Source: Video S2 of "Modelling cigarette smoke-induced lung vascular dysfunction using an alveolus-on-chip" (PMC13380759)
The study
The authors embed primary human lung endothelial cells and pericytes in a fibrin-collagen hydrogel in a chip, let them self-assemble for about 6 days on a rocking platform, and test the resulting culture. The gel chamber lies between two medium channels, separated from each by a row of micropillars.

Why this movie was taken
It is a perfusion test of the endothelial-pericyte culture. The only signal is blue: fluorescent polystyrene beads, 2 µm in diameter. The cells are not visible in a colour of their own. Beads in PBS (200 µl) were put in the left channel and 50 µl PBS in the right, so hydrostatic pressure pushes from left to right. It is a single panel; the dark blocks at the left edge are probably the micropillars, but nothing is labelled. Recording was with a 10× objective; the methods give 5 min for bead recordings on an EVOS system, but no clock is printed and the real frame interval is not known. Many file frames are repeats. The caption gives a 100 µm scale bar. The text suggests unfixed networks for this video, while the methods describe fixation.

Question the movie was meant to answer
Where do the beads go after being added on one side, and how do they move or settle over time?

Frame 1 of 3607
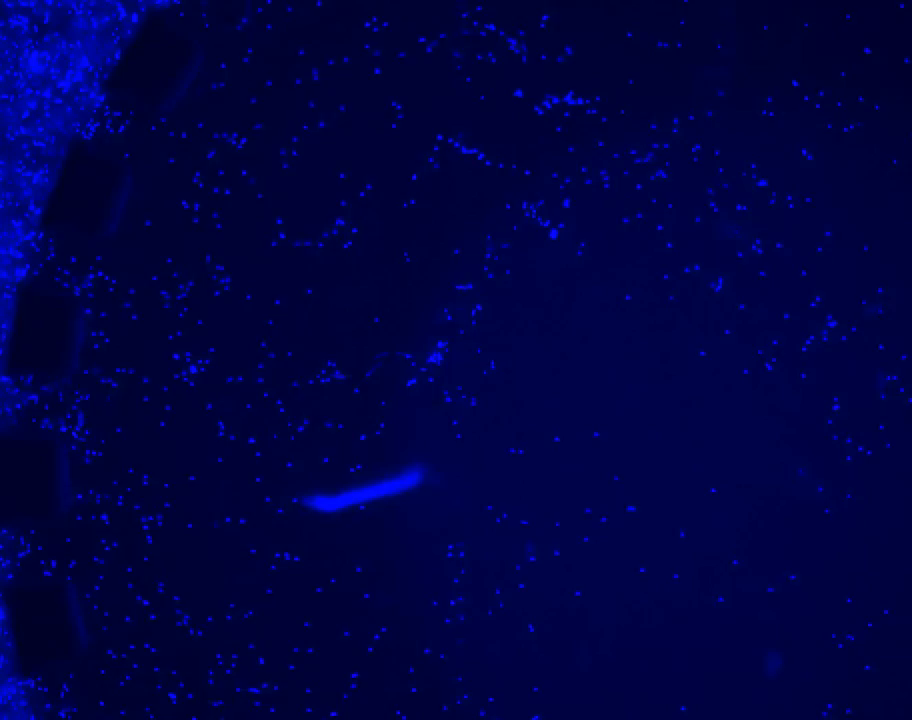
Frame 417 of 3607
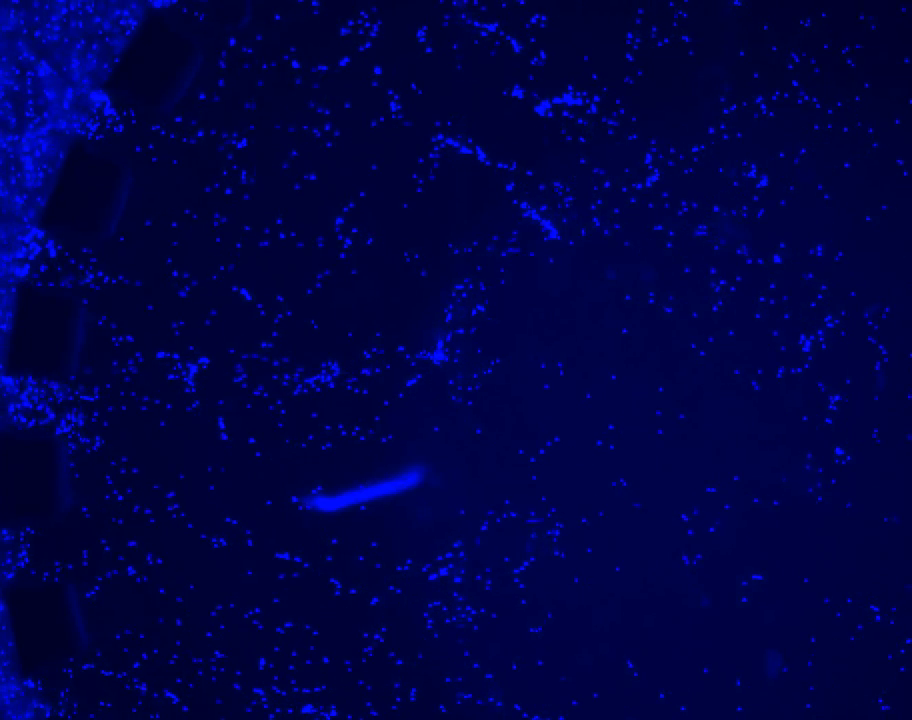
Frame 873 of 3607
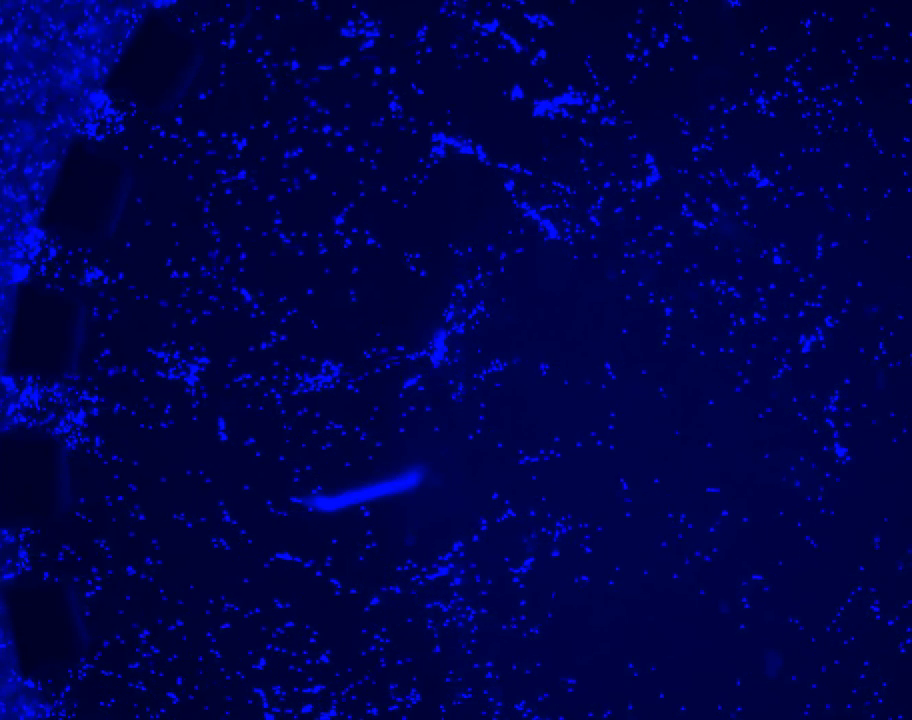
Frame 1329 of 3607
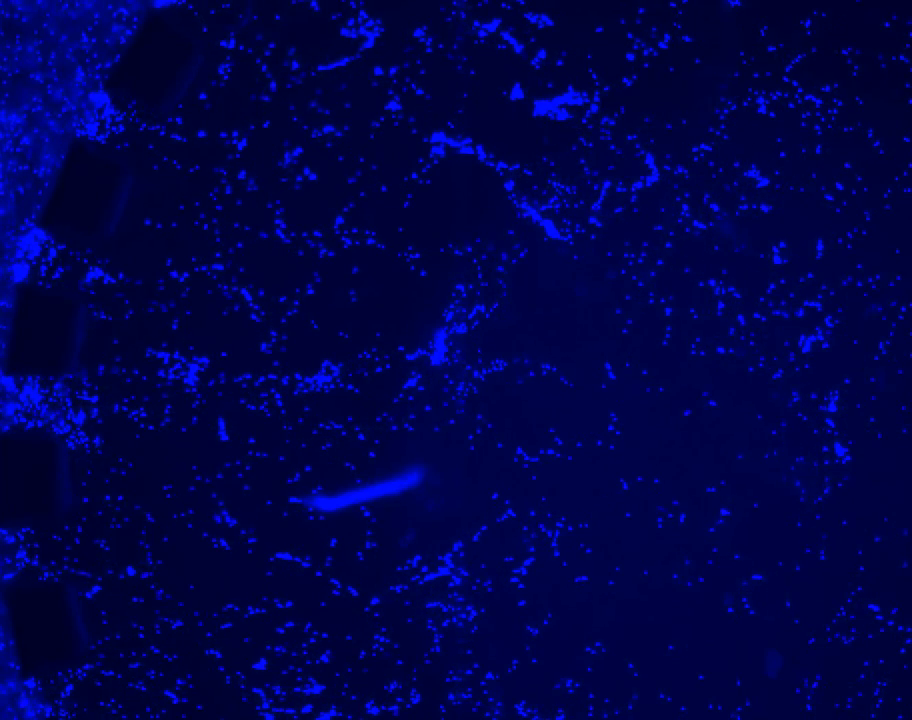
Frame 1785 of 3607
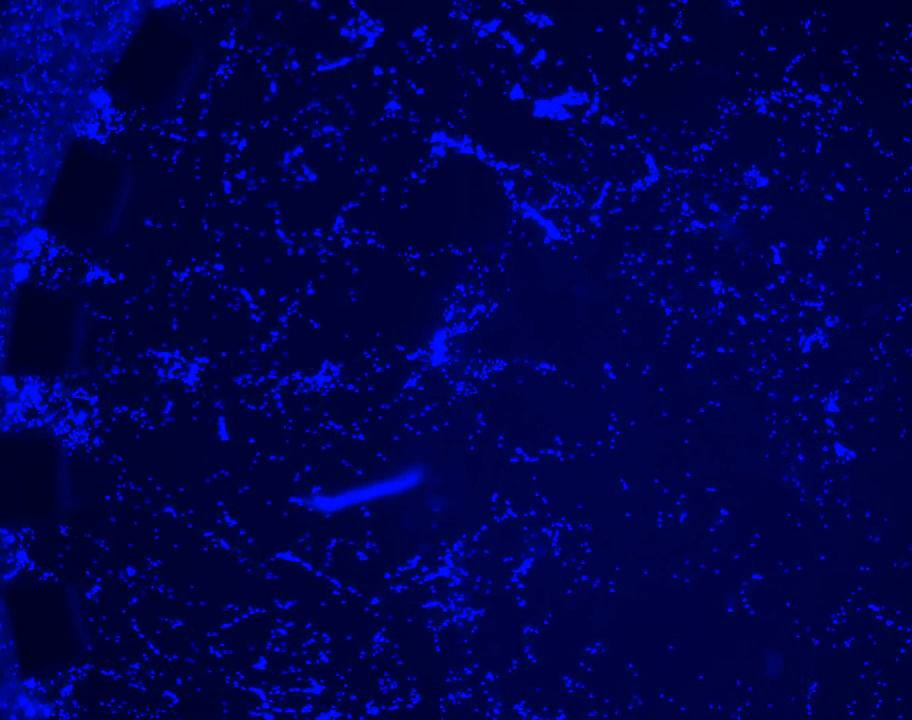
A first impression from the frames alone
The culture catches beads at preset sites, and the earliest few beads predict the final deposit map. Sparse strings already present at frame 1, such as the oblique mid-chamber line and the small group above the rod, become the thickest deposits at frame 3601 without moving. The notes measured about three quarters of late captures joining older deposits, roughly twice chance. Simple settling should give a more even film. Inference: narrow segments, branch points, sticky endothelial patches or protruding cells fix the sites, and each caught bead then raises the chance of the next capture. If the site is set by the vessel rather than by the first bead, the bead map would be a readout of local lumen calibre or wall state.

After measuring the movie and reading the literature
Beads keep lodging in the same neighbourhoods
In one movie, tiny beads pushed through a lab-grown lung vessel network lodged for good and kept lodging in the same neighbourhoods (265 of 292 early sites gained a neighbour), but the first beads forecast later ones only moderately, about as well as beads that stuck later, and why those places catch beads was not tested.

The tests that would settle this finding, a second bead load and a cell-free gel, do not exist in the paper, and growth over time cannot be tested in its other bead movie, which has one new capture in 23 distinct frames. All that follows rests on one movie.

The pattern is real. Beads pushed through the lung endothelial-pericyte network lodge and stay: 97% of 351 first-window beads are there at the end, without drift. New beads settle near old ones. Around 286 early events, late captures at 3-6 px are about twice as frequent as at nearby points with equal bead traffic, and the excess is gone by 15-25 px. Of 292 early events, 265 gain a late neighbour within 10 px. The link survives two traffic corrections (partial rho 0.36), in every half of the field, and outside the 25 biggest deposits.

The claim that the earliest beads foretell the map is too strong. Only 1,006 of 2,492 late events fall in bins that had an early bead, and only 450 of 2,538 lie within 7 px of one. First-window beads predict the last captures about as well as equal numbers caught later (rho 0.167 against 0.115-0.191). Two results lean the other way: early events are over-represented in the biggest deposits (52% against 36% of late events), and they slightly beat a random time split. Late beads merging into saturated clusters may explain part of this.

The idea that each caught bead recruits the next is not supported as the main engine. Captures per unit traffic fell by about a quarter while deposits grew more than threefold, with no left-right bias around old beads. But fixed sites and self-reinforcement can leave the same record (inference), so it is not excluded.

What fixes the sites is untested. Video S3 shows no clear enrichment of static beads in narrow segments or at junctions relative to the network. The chip itself may matter: the three biggest deposits lie just inside the rim of a bright disc, probably the round open top, although the rim effect is only suggestive (p=0.065) and traffic is higher there. Settling may contribute.

The paper reports beads spreading within seconds and exiting, and beads at the inlet pillars as failure; it gives no deposit map in the parts read. Site-fixed deposit growth is known in porous media (PMC12369462), and clustered bead trapping has served as a lung perfusion readout (PMC6499865). What is new is the setting.

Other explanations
(a) Caught beads recruit the next as main driver: about 15%. For: excess is strongest near contact; early events enriched in the biggest deposits. Against: captures per unit traffic fell from 8,851 to 6,471 while mean deposit area rose from 23,290 to 75,810 px, no left-right asymmetry around old beads (456 against 460 at 2-6 px; left-right is only a rough proxy for upstream). Saturated clusters undercount. A fixed-site mixture and a self-reinforcing process can leave the same time record (inference), so it is not excluded.
(b) Traffic, vessel-lane layout or depth stacking alone: about 12%. Two traffic measures leave partial rho 0.36, but depth and speed are unresolved in a projection.
(c) Chip geometry rather than culture: part of the site map, not excluded. A bright disc in the background, probably the chip's round open top (Fig. 1A), has its rim at x about 393 px. The three biggest deposits lie 13-36 px inside it; deposit density is 0.26-0.29 at 0-60 px inside against 0.157 overall, but traffic is also higher there, the rim test against random circles gives p=0.065, and only 2 of the top 25 deposits lie within 30 px. A lead only.
(d) Imaging artefact: about 3%.
(e) Settling as sole cause: about 3%; beads 1.05 g/cm3; no cell-free control, so it may contribute.
(f) Endothelial uptake: about 2%; cups take about 2-4 h in PMC7671188, Methods give 5 min recordings.

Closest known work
Nearest: PMC12369462 (passages opened): microfluidic porous medium, particles build up from single deposition sites at stagnation zones. Same: geometry-set sites and growth on old deposits. Differs: no living vessels; flow and clogging measured. 
PMC6499865 (passages opened): clustering of trapped 4 um latex particles in rat lung read as perfusion maldistribution. Same: bead map as a vascular readout. Differs: end-point, whole lung.
PMC7928530 (passages opened): simulated tumour cells adhere more at bifurcations. Differs: simulation, deformable cells.
PMC13186896 (passages opened): cluster growth in stagnation regions under oscillatory flow.
PMC7671188 (passages opened): endothelial uptake of polystyrene microspheres over hours.
PMC4980593, PMC5298679 (search abstracts only): latex clogging and accumulation.
Left as new: only the setting, a time-resolved capture map in one self-assembled endothelial-pericyte network; not found in my 8 searches.

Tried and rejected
Isolated new-peak counting gave early-late rho from -0.05 to 0.17: a result against the finding, discounted because it rejects peaks beside old deposits. Early beads against final area (0.52 at 24 px) is circular. Random time split favours early beads slightly, the equal-size predictor test does not; both reported. Upstream growth: null. Calibre and junctions in Video S3: no clear effect, crude actin mask covering 59% of the field. In Video S3 static beads are less dense than the moving-bead null at every radius (1.35 against 6.79 at 10 px), though that null is concentrated in few lanes; within 6 px they are below network chance (0.29 against 0.36), so no contact clustering there (peak detection limits close pairs). The 0-3 px deficit (0.39x) is expected, as a bright site cannot register a new event. Rim of the open top: suggestive, p=0.065.

